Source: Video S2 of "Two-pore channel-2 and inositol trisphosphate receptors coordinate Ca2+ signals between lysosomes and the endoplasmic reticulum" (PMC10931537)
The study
The authors use cell-permeable drugs that open the lysosomal channel TPC2, and caged IP3, to study how lysosomes and the endoplasmic reticulum (ER) interact in cytosolic calcium signalling in cultured human cells.

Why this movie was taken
It is one of a set of high-resolution recordings of HEK-293 cells. If Video S2, the cells lack all three IP3 receptors (ER calcium channels) and receive two TPC2 agonists together, TPC2-A1-N and TPC2-A1-P (30 µM each). If Video S3, the cells have IP3 receptors and caged IP3 is released by a UV flash, without TPC2 agonists. Green is Cal520, a cytosolic calcium dye, brighter when calcium rises; cells also contain the slow calcium buffer EGTA. Single panel, TIRF microscopy (about 140 nm depth), acquired at about 50 frames per second. The printed clock runs from 0 to 31 s. Scale bar 10 µm. The moment of stimulation is not marked in the frames seen.

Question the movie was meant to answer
Does cytosolic calcium change after stimulation in these cells, and if so where, when and over what area?

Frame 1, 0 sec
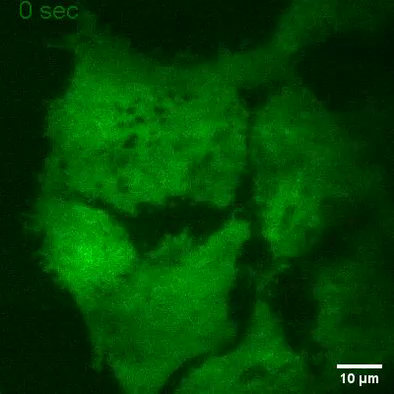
These HEK-293 cells form a small, flattened cluster, and the Cal520 signal comes from the thin layer of cytosol just above their attached membranes. Cells keep resting cytosolic calcium very low by pumping it out and into stores. The ER can release it through clustered IP3 receptors, typically as brief local "puffs" that may recruit neighbouring clusters into a wave. Lysosomes hold a smaller store, which TPC2 can tap. In other work, TPC2-A1-N favours calcium flow through TPC2 and TPC2-A1-P favours sodium, and together they give stronger calcium signals. EGTA should mop up calcium diffusing between sites, keeping release local. The test is either whether lysosomes alone can signal without IP3 receptors or, if this is the other recording, what IP3 does by itself.

The cells appear to be at rest: the dye is spread broadly through each footprint, with no sharp, puff-like hotspot. The compact cell at the cluster's edge is brightest, but dye loading or closer contact with the glass could explain that as well as higher calcium. Small dark spots in the large neighbouring cell are probably dye-excluding organelles or places where its membrane lifts off the glass. This frame therefore serves as each cell's own baseline.

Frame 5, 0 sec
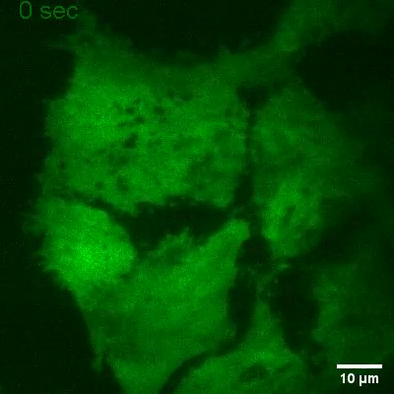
The cells are still at rest: cytosolic calcium has not visibly changed over this first tenth of a second. The Cal520 signal in the large cell and its compact neighbour is about 4% brighter, but the rise is shared by every cell, spread over whole footprints and no larger than frame-to-frame noise. A release site opening beneath the membrane should instead make a confined bright spot, and none appears. At rest, calcium pumps probably balance the small leak from stores and across the plasma membrane.

The dark spots in the large cell keep their positions and shapes, so they are stable structures or gaps in contact with the glass rather than passing dips in calcium. The compact cell also remains the brightest, as expected if its brightness comes from dye loading or close attachment, although a steadily higher resting calcium would look the same. With no sign yet of a stimulus, this quiet does not show whether the cells can respond.

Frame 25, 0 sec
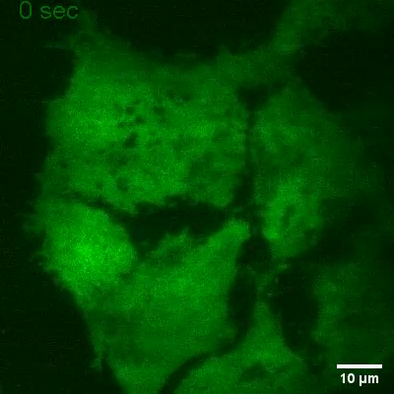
The cells remain at rest, with no calcium release visible at any site beneath the attached membrane over this fraction of a second. The Cal520 signal is marginally dimmer across the large cell and its neighbours together. That reverses the slight brightening noted before, which supports reading both as fluctuation in the recording rather than calcium moving in or out of the cytosol.

In other work, IP3-evoked puffs in HEK cells rise within about 20 ms and last only about 30 ms at half height [PMC6127726], so even this short interval could have held several. None appears, so ER and lysosomal release are either inactive here or too small and slow for the dye to report. With no stimulus mark seen yet, this stretch is probably still baseline, and it cannot tell a cell lacking IP3 receptors from an unstimulated cell that has them.

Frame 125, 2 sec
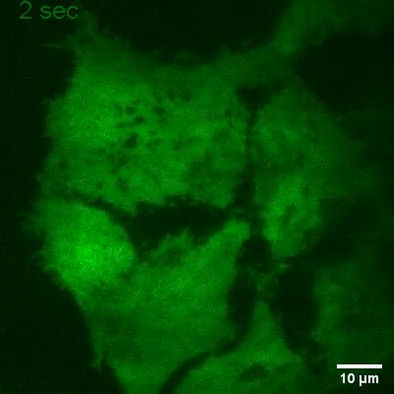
The large cell may already be leaking calcium at one spot, while the rest of the cluster holds resting calcium over these two seconds. Beside a dimmer zone of its footprint, in the half facing its right-hand neighbour, a patch about 3 µm across brightens faintly at around 1 s and again at about 1.5 s, by some 15% for less than a tenth of a second. Elsewhere Cal520 shifts only slightly across whole footprints, and the dark spots stay put, so nothing suggests that the attached membrane has moved.

A "#" appears beside the clock from about 2.0 to 2.2 s and is gone again by this frame. It is probably the stimulus mark, so the faint brightening came before stimulation and would be spontaneous release, perhaps from a few channels, though it is close to the flicker.

After the mark the cells have had only a fraction of a second to respond. Such a short mark would suit a UV flash, but could equally note agonist addition. In other work, uncaged IP3 starts puffs in HEK cells after about 0.4 s [PMC5702060], whereas TPC2 agonists must first reach lysosomes, so silence here does not yet separate the two.

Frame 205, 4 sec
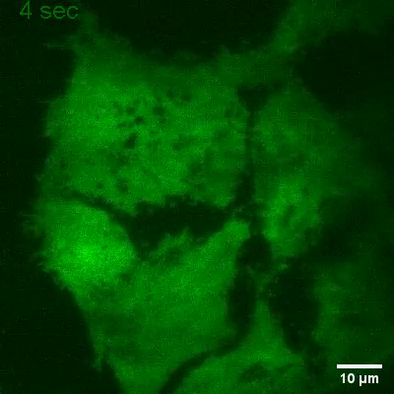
The cells hold cytosolic calcium close to rest, now roughly two seconds after the probable stimulus mark. Cal520 stays level in the compact cell and the neighbours. Only the large cell flickers faintly, by about 10% at 3.2-3.7 s, at the spot beside its dimmer zone that also flickered before the mark. That resembles continuing weak activity at one site rather than a new response, and no front spreads across a footprint as a wave would.

This near-silence carries a little more weight. In other work, strong IP3 uncaging evokes a flurry of puffs at many sites within a second in HEK cells with IP3 receptors [PMC5702060]. If the mark was a UV flash, the IP3 released was probably too little to open many receptor clusters near this membrane, although very brief puffs could be missed. If it marked TPC2 agonists, two seconds may be too short for them to mix, enter the cells and reach lysosomes. Small lysosomal leaks could also be buffered by EGTA or lie above the TIRF layer. The lack of a flurry therefore leans slightly towards the agonist recording, without settling it.

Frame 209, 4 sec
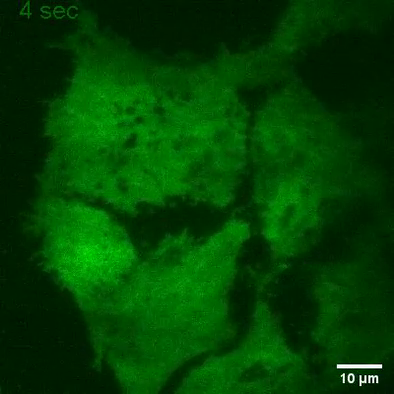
The cells keep cytosolic calcium at its resting level for another fraction of a second, still only about two seconds after the probable stimulus mark. Cal520 dims very slightly in the large cell, the compact cell and their neighbours at once. A shared change this small is better explained by recording fluctuation or slight bleaching than by cells clearing calcium in step. No cell shows a confined bright spot or a spreading rise, and the compact cell keeps its bright centre, as a standing difference in dye, attachment or resting calcium would.

The dark spots and cell borders also hold their places, so the attached membranes have not visibly lifted or retracted, and a release site near them should still be detectable. This short interval adds little to telling the two recordings apart: any agonist may still be on its way to the lysosomes, and weak IP3 release could still be below the threshold for puffs.

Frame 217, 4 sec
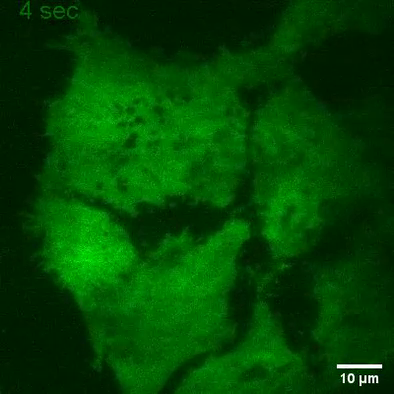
The cells are still holding cytosolic calcium near rest over this roughly fifth of a second, apart from a brief, faint brightening at the free edge of the large cell, about a quarter above its surroundings for under a tenth of a second. That could be a small release, or a thin edge fold dipping towards the glass. In the compact cell and the large cell as wholes, Cal520 dips and recovers by no more than the flicker between neighbouring frames, no interior spot persists or spreads, and the dark spots stay in place.

EGTA alone is unlikely to be hiding strong release close to this membrane. It binds calcium slowly, so in other work puffs remain visible at their source in its presence, while calcium spreading between sites is suppressed. A slow, weak leak from lysosomes is different: EGTA and the pumps could absorb it before Cal520 reports it, and lysosomes deeper in the cell lie outside the TIRF layer. The silence of the cell interiors therefore argues against vigorous puffs near the membrane at this moment, but not against slow or deep lysosomal release.

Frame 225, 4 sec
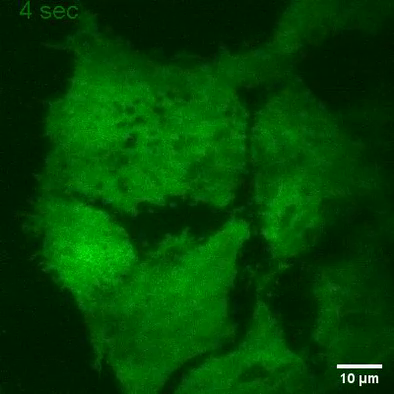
The cells stay close to resting cytosolic calcium over this sixth of a second. Cal520 dims slightly in the large cell and the compact cell together, within the flicker between neighbouring frames. The compact cell's bright centre neither sharpens nor spreads, so it still looks like a standing difference between cells rather than a release site. In the large cell, the spot beside the dimmer zone is again fractionally brighter than its surroundings, too faint to call a release on its own.

Puffs in HEK cells last only about 30 ms at half height in other work [PMC6127726], so this interval is several puffs long. It shows that no vigorous site was active in the imaged layer, but puffs open randomly and a gap this brief could fall between them even in cells with working IP3 receptors. It therefore does not strengthen the slight lean towards the agonist recording, and TPC2 agonists, if present, may still be reaching the lysosomes.

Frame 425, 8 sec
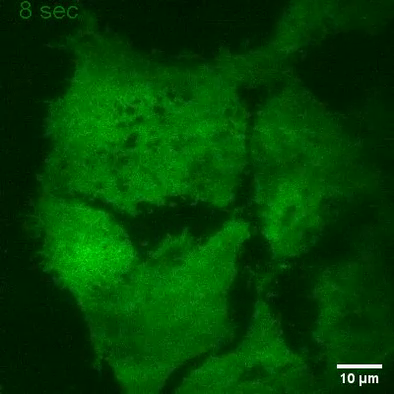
The large cell now makes the first strong local calcium release, about 2.6 s after the probable stimulus mark, and a second site joins it. Beside the dimmer zone in the half facing its right-hand neighbour, a patch 2.6 µm across brightens by about 70% in Cal520 from 4.6 s, flickers until about 6 s and fires again more weakly near 7.8 s. From 4.9 to 5.8 s another patch, some 17 µm away among the dark spots, stays raised by 20-25%. A dim cell at the far side of the cluster shows a fainter spot at about 5-6 s. By 8 s all are back at baseline.

Each rise stays local and no wave follows, as expected if EGTA suppresses recruitment between sites. The second site started within half a second of the first, which may be chance or a shared cause.

A small cluster of ER IP3 receptors opening together could do this. However, puffs in HEK cells usually last about 30 ms [PMC6127726], whereas the second site stayed active for nearly a second. Repeated firing, long-lived channel opening, or release from a lysosome would fit that better. The first site had flickered faintly before the mark, so these events cannot be assigned to the stimulus.

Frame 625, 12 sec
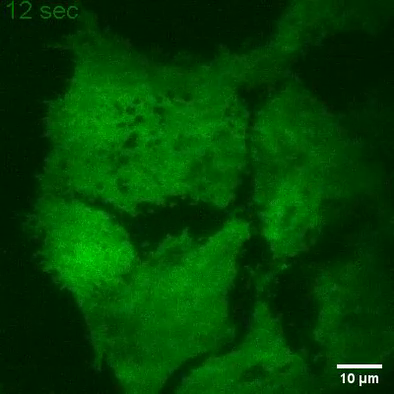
The large cell's right-hand neighbour makes a sharp local calcium release at about 9 s, roughly seven seconds after the probable stimulus mark. A patch 2.4 µm across beside the dim oval zone of that cell brightens by about half in Cal520 and is gone within about a fifth of a second. Near 10 s the free edge of the large cell brightens by about a quarter for less than a tenth of a second, which could be a small release or a thin fold dipping towards the glass. The large cell's two earlier interior sites stay quiet, and by 12 s all cells are at baseline.

So brief and confined a release is the most puff-like seen so far, and would fit one cluster of IP3 receptors opening and closing. A short burst from a lysosome could look the same. No footprint brightens steadily and no wave crosses one, which rules out slow or widespread signals near this membrane.

In other work, strong IP3 uncaging keeps many sites per cell firing [PMC5702060], so this sparse activity would need weak IP3 release. If TPC2 agonists are present, slow arrival at lysosomes would also give scattered events. The two recordings remain unresolved.

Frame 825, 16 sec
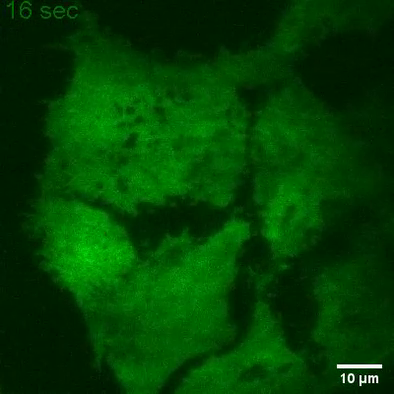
Three cells make small, brief calcium releases over these four seconds, about 10-14 s after the probable stimulus mark. From about 12.8 s the free outer edge of the compact cell flickers in Cal520 and peaks near 13.6 s, by about a third. At nearly the same moment, the large cell brightens by about 30% in a patch 2.8 µm across right beside one of its dark spots, for roughly a tenth of a second. Near 15.7 s the broad cell's tip, which points toward the right-hand neighbour, brightens two or three times by about a fifth. No patch spreads, and all are quiet at 16 s.

The release next to a dark spot would be telling if that spot were an organelle, since a lysosome or nearby ER could then be the source; it may equally be a place where the membrane lifts off the glass. At the compact cell's edge, thin folds moving towards the glass might mimic a calcium rise.

No footprint brightens steadily, so any lysosomal leak through TPC2 is not raising calcium widely near the membrane. A late rise remains possible. If IP3 was uncaged instead, it may still be present, because this type of analogue is broken down more slowly than natural IP3 [PMC5702060].

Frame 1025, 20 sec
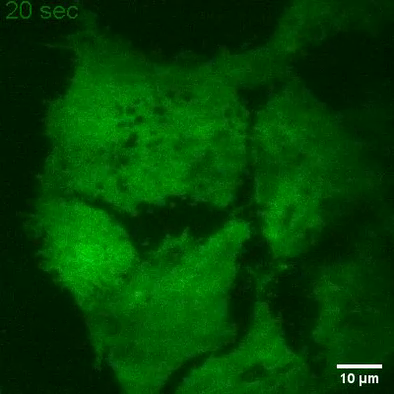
The cell across the narrow gap from the broad cell now releases calcium repeatedly and strongly, starting about 15 s after the probable stimulus mark. Its Cal520 hotspot, beside a dim oval zone, opens briefly at 17.1 s, falls back, then more than doubles and spreads to about 4 µm for almost 0.4 s, shuts, and fires in further bursts until about 19.3 s. The broad cell fires near the compact cell at 19.8 s, by about 40% for less than a tenth of a second, and more weakly at the same place at 20 s. A weaker, longer rise may also be starting in the middle of the large cell at about 20 s.

The gap-side site therefore turned on and off several times over two seconds. Typical puffs in HEK cells last about 30 ms [PMC6127726], so either receptors there were held open or refired rapidly, or a different channel with longer openings was responsible. Calcium released by one opening can also help reopen neighbouring channels.

Neither signal becomes a wave, as EGTA should ensure. IP3 receptor clusters remain possible, but prolonged release starting this late makes delayed lysosomal release through TPC2 at least as plausible.

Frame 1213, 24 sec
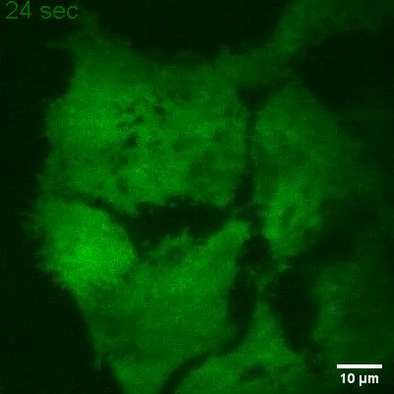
Local calcium release continues at old and new sites, about 18-22 s after the probable stimulus mark. The gap-side cell fires again at its earlier site at 22.5-22.8 s in two bursts, each nearly doubling Cal520. At 23.4-23.6 s a compact hotspot 2.6 µm across, more than twice its baseline, opens at the outer edge of the large cell's right-hand neighbour. As it fades, the gap-side cell fires again more weakly, and by 24 s both are at baseline. The compact cell shows a faint rise near 21 s, and the broad cell's spot only flickers.

The middle of the large cell behaves differently. A patch about 3.3 µm across stays 15-20% brighter from about 20.3 s, drops back near 22.6 s for about 0.3 s and then returns. Such abrupt on-off steps look like a release channel, or a few, staying open for seconds while pumps and EGTA hold the rise small and local.

The repeated firing at one place points to a fixed release site. IP3 receptor clusters behave this way in other work, but openings lasting seconds are unlike ordinary puffs, so lysosomal release or calcium entry across the membrane becomes a stronger alternative. The overlap in two separate cells may be chance, since neither signal is seen crossing between them.

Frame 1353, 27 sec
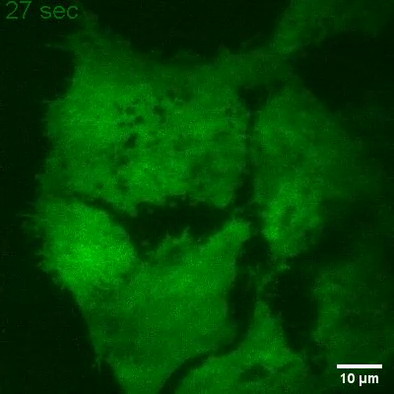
The compact cell makes its strongest local calcium release, about 24 s after the probable stimulus mark. At 25.8-26.2 s a bright Cal520 hotspot 2.3 µm across appears at its free outer edge, rises by 70-90%, dips, and rises again before vanishing. This is the place that flickered at about 13 s, so it is probably a fixed release site, although an edge fold dipping repeatedly towards the glass could look similar. No wave crosses the compact cell, and its steady bright centre lies elsewhere and still looks like a standing difference.

Meanwhile the middle of the large cell holds its weak rise of about 20% for most of these three seconds, closing for a few tenths of a second near 24.3 s. The broad cell's spot near the compact cell flickers briefly several times.

In other work, puff sites sit in ER close to the plasma membrane [PMC6127726], so an edge site is plausible for IP3 receptors. But the compact cell's event lasts about 0.4 s and the large cell's persists for seconds, both far longer than the 30 ms of typical HEK puffs. Sustained receptor activity, lysosomal release, or calcium entry across the plasma membrane remains possible.

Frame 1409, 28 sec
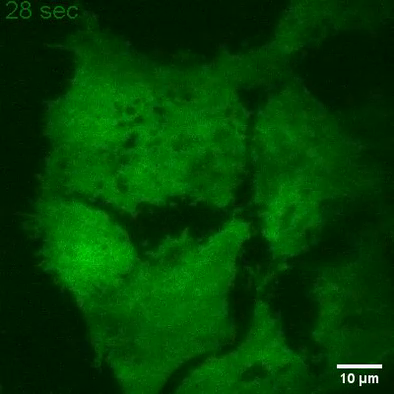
The large cell keeps releasing calcium weakly at its central patch for about a second, roughly 25-26 s after the probable stimulus mark. Cal520 there is mostly 15-20% above its earlier level over about 3 µm, and drops to baseline at least twice for a tenth of a second or less before returning. The compact cell's outer edge and the other strong sites are quiet, and whole footprints change only within shared flicker.

This is easy to overlook because the rise is small, yet it has lasted about eight seconds with only short gaps. The abrupt closing and reopening at a fixed place argue for channels gating, rather than dye loading or slow membrane movement. Each closure brings calcium fully back to baseline within tens of milliseconds, so pumps, EGTA and diffusion clear it as fast as it enters.

A store site that stays open this long is unlike a typical puff. Prolonged IP3 receptor activity, a lysosomal channel such as TPC2, or a plasma-membrane channel could each produce it, and the dye alone cannot tell these apart. It weakens the case for ordinary IP3-evoked puffs.

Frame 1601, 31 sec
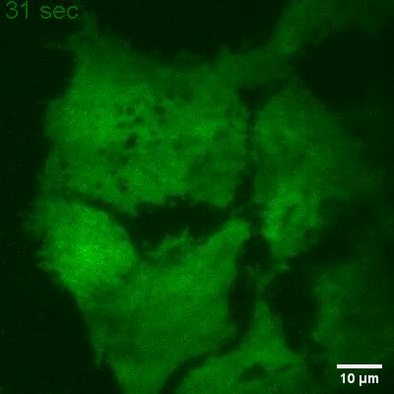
The cells are still releasing calcium locally in these last three seconds, about 26-30 s after the probable stimulus mark. The large cell's central patch strengthens at 28.4 s to nearly 40%, then falls abruptly to baseline at 28.8 s and stays there, ending a rise that had come and gone for over eight seconds. The right-hand neighbour fires again at its outer edge at 29.5-29.8 s, by about 50%, and more weakly near 31.7 s, at the place that fired at 23 s. The broad cell's tip flickers faintly at 31 s. All sites are near baseline in the final frame.

Across the recording, calcium rose in confined patches a few micrometres wide at fixed, reused sites, lasting from under a tenth of a second to seconds, with no visible wave or cell-wide rise. EGTA and the pumps probably kept each release local.

Many events outlast the roughly 30 ms of HEK puffs [PMC6127726], and they were scattered rather than forming a prompt flurry. Release by lysosomal TPC2 therefore becomes modestly more likely than ordinary IP3-evoked puffs, but the dye does not identify the store, and weak activity before the mark means that some release was probably spontaneous.

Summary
Cells keep cytosolic calcium low with pumps and buffers, so opening a few store channels produces a local rise that Cal520 reports just above the attached membrane. A "#" at 2.0-2.2 s probably marks the stimulus. Before it, the cells were quiet except for a faint flicker (about 15%) at one site in the large cell. That site fired strongly from 4.6 s, with a second site in the same cell at 4.9-5.8 s. Scattered releases followed: the right-hand neighbour at 9 s, the large and compact cells near 13.6 s, and the broad cell's tip near 15.7 s. The gap-side cell then fired repeatedly at 17.1-19.3 s and again at 22.5-23.8 s, the broad cell at 19.8 s, the right-hand neighbour's edge at 23.5, 29.6 and 31.7 s, and the compact cell's edge at 26 s. From about 20.3 to 28.8 s the middle of the large cell held a weak rise of 15-20% that switched off and on. Each rise covered about 2-4 µm, without a wave, probably limited by diffusion, EGTA and pumping. The source was not identified.

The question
Partly answered. Cytosolic calcium does change, from 4.6 s to the end, in confined patches at roughly ten or more sites in at least five cells. Most releases last a few tenths of a second or less; one lasts over eight seconds with gaps. No cell shows a cell-wide rise. The movie does not show that the stimulus caused these events: the mark's meaning is uncertain, baseline is two seconds, one site flickered before it, and there is no unstimulated control. In other work, IP3 uncaging in HEK cells gives a flurry of puffs after about 0.4 s [PMC5702060], each about 30 ms long [PMC6127726]. In two companion recordings of this set, most flashes likewise stay above half height for only one sample, about 60 ms, whereas about three quarters of those here outlast that. This modestly favours the agonist recording, with release through lysosomal TPC2, over ordinary IP3 puffs, but the companions' conditions are not stated and the store is unlabelled. TPC2-A1-N has also been reported to release ER calcium in other cell types without TPCs or IP3 receptors [PMC12446622]. Releases shorter than about 60 ms may have been missed.

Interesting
1. The large cell's central patch turned off and on abruptly for over eight seconds. It may be a few long-lived channels in a lysosome, the ER or the plasma membrane. Confidence in the rise is high; in the source, low. Imaging lysosome and ER markers with Cal520, in cells with and without TPC2 or IP3 receptors, would test it.

2. Several sites were reused: the gap-side site at 17 and 22-24 s, the right-hand neighbour's edge at 23.5, 29.6 and 31.7 s, and the compact cell's edge at 13.6 and 26 s. Fixed release sites are likely, though edge folds could mimic the last. Removing external calcium, emptying the ER with thapsigargin, or blocking lysosomal filling with bafilomycin would separate the sources.

3. The site that fired first after the mark had flickered faintly before it. The stimulus may have strengthened an already active site, or the release may be spontaneous. Confidence is low. Longer baselines and vehicle or flash-only controls would show which.

